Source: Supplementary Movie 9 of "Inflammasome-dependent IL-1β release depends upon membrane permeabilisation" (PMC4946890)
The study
The authors ask how the inflammatory protein IL-1β leaves macrophages. They prime mouse macrophages with LPS, activate the inflammasome with a second stimulus such as extracellular ATP, and test the plant polyphenol punicalagin (PUN).

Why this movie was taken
It is one of a pair (Movies 8 and 9) on the plasma membrane during ATP stimulation; the on-screen label "PUN + ATP" marks this as the punicalagin one. Live mouse bone marrow-derived macrophages, LPS-primed (1 µg/ml, 4 h), are labelled with cholera toxin B-Alexa Fluor 647, which marks cholesterol-rich membrane rafts. Fluorescence is shown in inverted grey, so darker means more label. Matching figure: ATP 5 mM, punicalagin 25 µM. Single panel; the first frame has no treatment label (pre-ATP in the figure). Printed clock 00:00 to 36:30, read as min:s, 74 frames, so about 30 s apart. Scale bar 10 µm (from the matching figure).

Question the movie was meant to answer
What happens to the cell's outline and to the membrane label over time when ATP is given with punicalagin?

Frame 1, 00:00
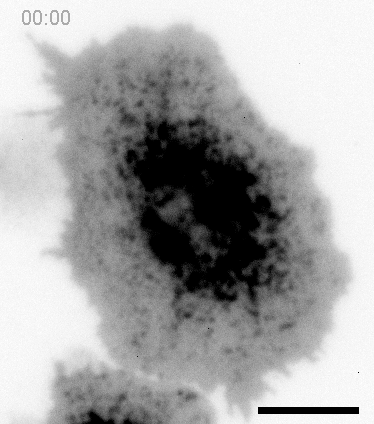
This is a living, LPS-primed macrophage, stocked by priming with pro-IL-1β and NLRP3. In such cells, extracellular ATP normally opens P2X7 channels; potassium leaves, NLRP3 assembles an inflammasome, and caspase-1 matures IL-1β. IL-1β lacks a secretory signal peptide, so it cannot take the usual ER-Golgi route, and how it crosses the plasma membrane is the open question. Caspase-1 activation can also permeabilise that membrane and kill the cell. The movie asks whether the surface keeps its shape and raft lipids when ATP arrives with punicalagin.

Cholera toxin B binds the ganglioside GM1 in the outer leaflet, but live cells also internalise it. Both pools seem present before treatment: a thin, even veil of label extends to the cell margin, while puncta, probably endosomes, become denser toward a heavily labelled central mass, probably endosomes and Golgi around the nucleus. The greater cell thickness there would add to the signal, and its saturation hides modest changes. The paler gaps may be nucleus or vacuoles.

The macrophage is well spread, roughly 30 by 37 µm, with a continuous edge, broad thin lamella and a few spikes that are filopodia or retraction fibres. No blebs or swelling are visible, so it looks intact and adherent, beside a similarly labelled neighbour.

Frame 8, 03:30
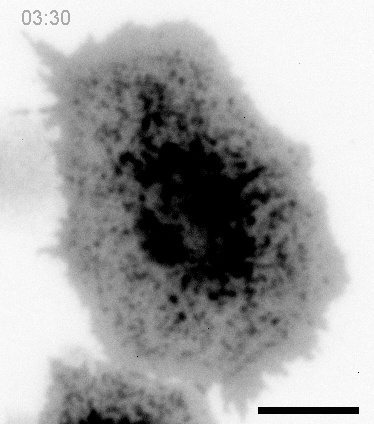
The macrophage is still at its untreated baseline, since no treatment label has appeared, and its surface is holding steady while labelled membrane moves about inside. The outline keeps its lamella and spikes, with no blebbing, swelling or retraction, and the thin veil of cholera toxin B still reaches the margin, so the cell has not visibly lost surface GM1.

The internal pool is restless. Puncta become more numerous and distinct around the central mass, especially in a cluster extending toward the narrower end of the cell and in short streaks on the opposite flank, while the pale gaps in the mass change shape. This fits endosomes and tubular carriers, probably moving along microtubules, perhaps with continued uptake of surface-bound toxin. The neighbour's puncta also sharpen, so a small focus change could contribute. Because this precedes the labelled treatment, such traffic alone should not later be read as a response to ATP or punicalagin.

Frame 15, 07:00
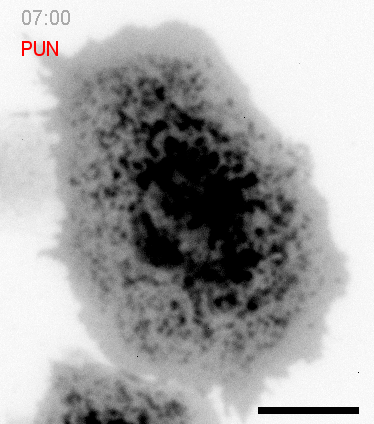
The macrophage keeps its surface steady while its internal membranes go on reorganising, and it now meets punicalagin alone: the label reads "PUN", with no ATP yet. The lamella, spikes and continuous veil of cholera toxin B persist without blebbing, swelling or obvious loss of surface label, so P2X7 and inflammasome activation by the added ATP is still to come.

Inside, the solid perinuclear mass has gradually loosened into lobes and coarser puncta, its pale gaps have widened, and puncta around it look larger and darker. Carriers probably moved, clustered or fused, as endosomes do while they mature. The neighbour's puncta coarsen too, so shared traffic is plausible, though a focus change could contribute.

This loosening was already clear by 06:00, before the label appeared, so punicalagin need not have caused it. At most 30 seconds of labelled exposure is too little to judge the drug's effect.

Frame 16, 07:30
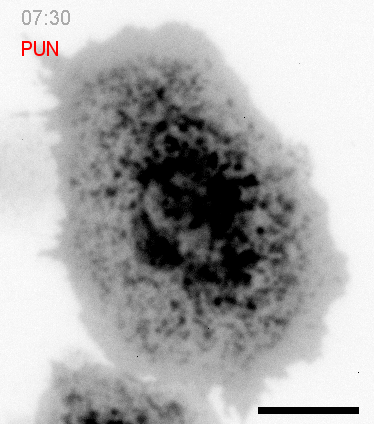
In its first half-minute or so of labelled punicalagin exposure, the macrophage keeps its shape, but its cholera toxin B signal begins to fall. The lamella and margin hold position without rounding or blebbing. The thin veil still reaches the edge yet is about a tenth weaker than at 07:00, puncta weaken by a similar fraction, and the perinuclear mass opens up as parts of it drop out of saturation. The veil had been steady until now, so the fall begins with the drug rather than with slow bleaching.

The neighbour weakens too, which points to a cause acting on both cells: punicalagin dimming or displacing the toxin, or some disturbance from adding the solution. Puncta stay sharp, so a focus shift explains this poorly. ATP has still not been added, so protection cannot be judged.

Internal carriers keep shifting over short distances. Several nearby puncta remain recognisable, suggesting local rearrangement of endosomes rather than dispersal; the wider pale gaps may simply be structure uncovered by falling signal.

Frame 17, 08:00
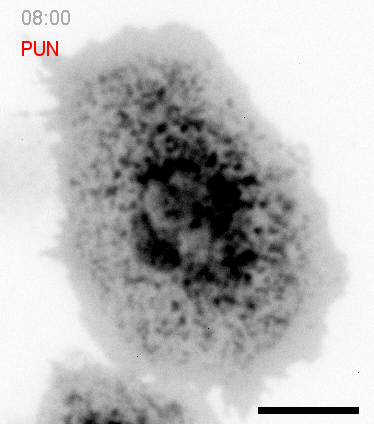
About a minute into punicalagin, the macrophage still keeps its adherent shape, with no blebbing or swelling, while its cholera toxin B signal weakens further. The thin veil is now about a quarter below its 07:00 level. Puncta lose contrast too, but over the last half-minute much less than the veil. The perinuclear mass resolves into separate lobes around wider pale gaps. Most lobes and many puncta stay in place, so the endosomes and probable Golgi have not dispersed; less saturation now exposes structure that was hidden.

The neighbour fades as well, so the cause is shared. Uniform bleaching or dimmer illumination would weaken veil and puncta equally, so the larger loss from the veil suggests that label at the cell surface is affected more than label inside. Punicalagin could quench the exposed dye or release toxin from GM1; neither is shown. Surface membrane above and below the organelles adds signal there, so a weaker surface pool would also lighten the interior. ATP is still absent, and the baseline is falling.

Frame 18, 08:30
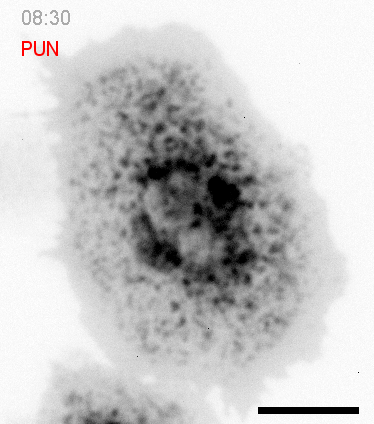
The macrophage keeps its adherent shape about a minute and a half into punicalagin, while its cholera toxin B signal falls again. The lamella holds position without blebbing or retraction, yet the thin veil is now about half as strong as at 07:00, whereas the contrast of puncta has fallen by only about a quarter to a third. Most lobes and many puncta stay in place and reasonably sharp, so defocus or dispersal of endosomes explains this poorly.

The veil was steady before treatment, so bleaching does not fit. In a companion movie of another macrophage given punicalagin, the veil also falls by about half within two minutes of the label, which makes this a repeatable effect of adding the drug rather than an accident in one dish. Because the veil loses most, punicalagin probably acts mainly on exposed toxin, by quenching the dye or loosening its hold on GM1. Less label therefore need not mean less GM1 or fewer rafts. ATP is still absent.

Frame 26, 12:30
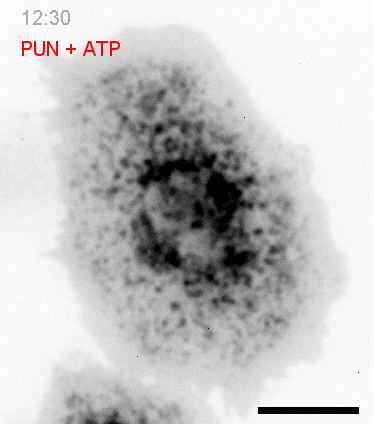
The macrophage has met ATP for about a minute (label from 11:30), on top of some four and a half minutes of punicalagin, and its surface has not visibly responded. The lamella and margin hold position, without blebs, swelling or retraction. P2X7 can open within seconds, but potassium loss would not show here, and an ATP-only companion cell is also still spread at this clock time, so protection cannot be judged yet.

The loss of cholera toxin B signal stopped at about 09:00 and the veil has been level since, so the drop was a limited event after drug addition, not steady bleaching or continuous shedding.

The main change is that internal traffic has become quiet. Endosomes and probable Golgi, which rearranged from frame to frame before treatment, now keep nearly the same pattern for minutes; a small ring-like cluster toward the narrower end is recognisable throughout. This stillness set in before the ATP label. An untreated companion cell kept rearranging its endosomes for an hour, so punicalagin itself is the likelier cause, although traffic here was already slowing slightly before the drug.

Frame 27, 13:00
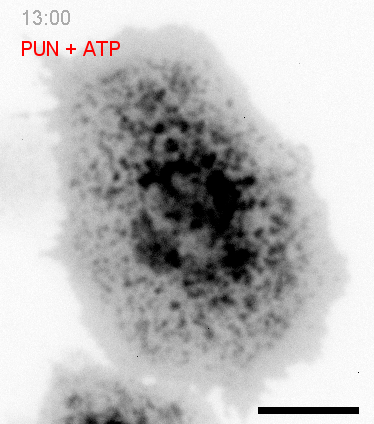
The macrophage keeps its adherent shape about a minute and a half after the ATP label, but its cholera toxin B signal now rises. Within 30 seconds the thin veil gains more than a quarter and the neighbour about a fifth, while the contrast of puncta gains about half as much as the veil. This mirrors the earlier fall, when the veil lost most, so probably the exposed label that punicalagin had dimmed is partly restored, for instance as the added ATP solution dilutes or alters the drug. Fresh binding of toxin is possible. A slower delivery of endosomal membrane to the surface would not suit so abrupt a step in both cells. The cause is not shown.

The partial recovery weakens permanent toxin loss as the whole reason for the earlier drop. Perinuclear lobes look fuller and more joined, though rising signal could produce this without fusion; the internal pattern also begins to shift again after several quiet minutes.

In an ATP-only companion cell the cell body starts drawing inward at about this time. Here no such contraction, blebbing or swelling is visible.

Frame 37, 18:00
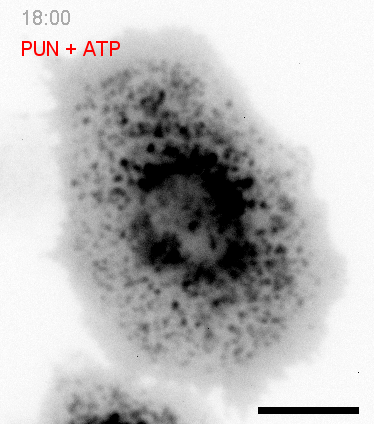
Six to seven minutes into ATP with punicalagin, the macrophage keeps its adherent shape while its internal membranes gather around what is probably the nucleus. Traffic revives between about 13:00 and 16:30: the labelled lobes join into a thick crescent, and by 18:00 most puncta have cleared from the pale region it borders. The lamellar veil does not darken in parallel, so rising signal alone does not explain the joining. Endosomes probably moved toward the microtubule-organising centre and Golgi, where they may be clustered rather than fused. Separate round puncta also come to occupy the place of the ring seen at 12:30, which favours clustered endosomes over a vacuole.

In an ATP-only companion cell, the whole cell body contracts to a compact mass within about three minutes while its lamella stays behind. The gathering here begins at a similar time, so it may be a milder response to the same ATP signal, which would mean that punicalagin has not stopped ATP from reaching the cell. The outline draws in by only 2 to 3 per cent, with no blebbing, swelling or gross retraction. Later damage remains possible.

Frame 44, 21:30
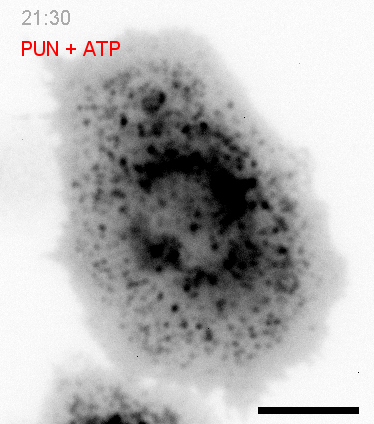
About ten minutes into ATP with punicalagin, the macrophage keeps its footprint, but its thick cell body is becoming marked off from the lamella. By about 20:30 a row of puncta lines the body's edge along one flank, and since 18:00 the diffuse cholera toxin B signal over the body has risen by a tenth or more, faster than over most of the thin lamella. The body may be thickening or swelling slightly inside a fixed outline, or endosomes may be gathering at its edge; a small focus change could add to this.

The contrast with ATP alone is strong. In the companion movie the cell body begins to swell beyond its contracted edge at about 20:00 and becomes a round balloon over the lamella by 22:30. Here no balloon, bleb or gross retraction appears, which favours protection, though small pores would not show.

The perinuclear crescent has stopped growing. Labelled membrane stays compact along one flank of the probable nucleus while the arm below thins into separate clusters. Many puncta hold nearly the same place over the last minute, suggesting little net transport. The pale region's persistence supports a nucleus rather than a transient vacuole.

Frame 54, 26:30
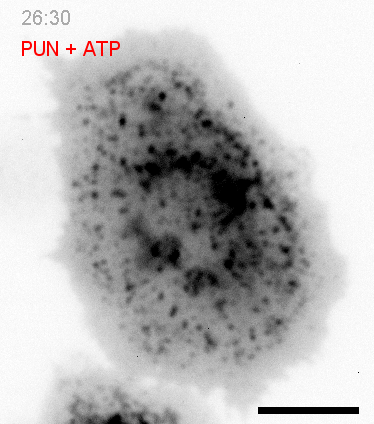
About 15 minutes into ATP with punicalagin, the macrophage still holds its shape, and the edge of its cell body is now outlined. The puncta along one flank have joined into a nearly continuous line by about 25:00, and since 21:30 the line has moved outward by roughly 0.3 µm. The diffuse cholera toxin B signal over the body stays at its raised level while the lamella hardly changes. This could be a body edge that has thickened or spread slightly, or a membrane fold; it has not become a balloon as in the ATP-only companion cell.

The perinuclear crescent continues to come apart: by 24:00 its arm toward the narrower end has changed from a nearly continuous band into separate clumps, while the dense mass on the flank stays put. A rounded cluster nearer the narrower end fades, leaving mainly one dense punctum.

Many other puncta remain in nearly the same places for five minutes. A companion cell given punicalagin without ATP becomes at least as still, so the drug alone can explain the quiet traffic, perhaps by limiting cytoskeletal transport. An intact outline is compatible with protection but does not prove a healthy cell.

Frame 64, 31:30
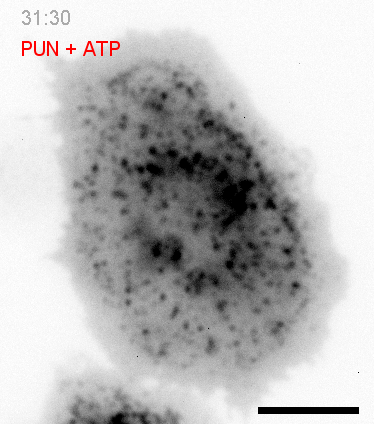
About 20 minutes into ATP with punicalagin, the macrophage keeps its spread, attached shape, and its internal membranes are nearly stationary. The lamella holds position and the cholera toxin B veil remains continuous, without blebbing, ballooning or gross retraction. In the ATP-only companion movie the cell has been a balloon above its lamella for several minutes by this clock time, so this cell's intact outline is now informative, though it is one cell against one cell, and small pores and IL-1β release remain invisible.

The line along the body's edge persists, having moved outward a further 0.3 µm or so since 26:30, so the body has at most thickened or spread very slightly beneath a steady outline.

The dense mass beside the probable nucleus gradually resolves into lobes, without visible fragments moving away, and puncta lose some contrast. The diffuse veil does not fall with them, so general bleaching explains this poorly; slow loss of label from endosomes, or its spread into membranes too fine to resolve, are possible. The persistent puncta further support limited net transport, as in the companion cell given punicalagin alone.

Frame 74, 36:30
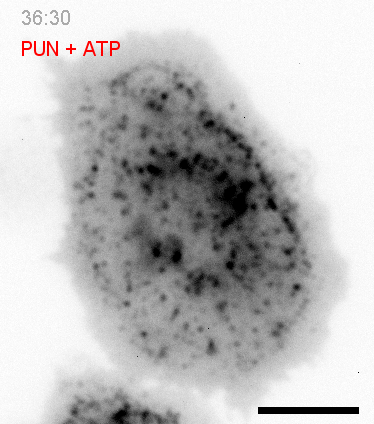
About 25 minutes into ATP with punicalagin, the macrophage ends the movie attached and spread, with its surface label continuous and without the ballooning that the ATP-only companion cell shows by now. In related work, punicalagin slows dye entry after inflammasome activation and also blocks dye uptake and LDH release caused by detergents, which points to an action at the plasma membrane (PMC6544845). This movie fits that, but it cannot exclude a block at P2X7 or the inflammasome, or show whether IL-1β was released.

Little else changes. The line along the flank where the cell body meets the lamella stays in place and about as marked as at 31:30, and a faint arc persists at the narrower end. Together they probably trace the edge of the body, as a fold or as endosomes held there. Puncta are at their stillest of the whole ATP period. In pyroptosis, loss of cell movement accompanies gasdermin pores (PMC5682879), so stillness alone is not proof of health, although here it began before ATP. The veil falls very little, and the visible part of the neighbour grows slightly darker, so there is no general fading.

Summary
In LPS-primed macrophages, ATP normally opens P2X7; potassium leaves, NLRP3 assembles an inflammasome, and caspase-1 matures IL-1β and can permeabilise the plasma membrane. Here cholera toxin B reports GM1 at the surface and in internal membranes, probably endosomes and Golgi.

Before treatment (00:00 to 06:30) the macrophage was spread, its outline grew by 2 to 3 per cent, and its internal membranes rearranged constantly. Under punicalagin alone (label from 07:00) the thin veil lost about half its signal by 09:00, puncta less, and the neighbour dimmed too; internal traffic then became quiet. After ATP was added (label from 11:30), signal partly recovered in one step at 13:00, traffic revived briefly, and labelled membrane gathered beside the probable nucleus by 18:00. From about 20:30 a row of puncta marked one edge of the thick cell body and became a nearly continuous line by 25:00. The body's diffuse label rose and then held while the perinuclear mass lightened. Puncta grew ever stiller to 36:30, and the cell remained spread.

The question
With ATP and punicalagin, the macrophage keeps its broad outline for 25 minutes: no blebbing, ballooning or rounding is visible, and its area shrinks by only about 3 per cent (compare 12:30, 21:30 and 36:30). In the ATP-only companion movie, with the same treatment label time of 11:30, the cell body contracts by 14:00 and swells into a balloon over its lamella from about 20:00. The difference favours protection by punicalagin.

A continuous cholera toxin B veil also persists, but paler than at 00:00. The loss occurred under punicalagin before ATP, and a punicalagin-only companion cell shows the same drop, so ATP need not have caused it.

The outline answer is clear for this cell; the label answer is partial, because the drug changes the signal and saturation limits comparison. It is one complete cell against one ATP-only recording, with no measure of pores, inflammasome activity or IL-1β release.

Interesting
Punicalagin dims the veil more than the puncta (07:00 to 09:00), and part of the veil's signal returns at 13:00. The polyphenol may quench exposed dye or displace toxin from GM1. I am confident of the drop, unsure of its cause. Tests: vehicle addition, dye-toxin fluorescence with the drug in vitro, and an independent membrane marker.

Endosome traffic quiets before ATP (09:00 to 12:30). It stays active for an hour in an untreated companion cell and stops in one given punicalagin alone, so the drug is the likely cause. I am fairly sure, though traffic was already slowing slightly before the drug and 30-second sampling misses fast movement. Tests: one-second imaging, with actin and microtubule markers.

A line forms at the cell-body edge (20:30 to 25:00), about when the ATP-only cell balloons. The body may swell slightly but be restrained, or endosomes may collect at a membrane fold. I am confident of the line, not its meaning. Tests: confocal stacks for cell volume, with a dye for membrane permeability.

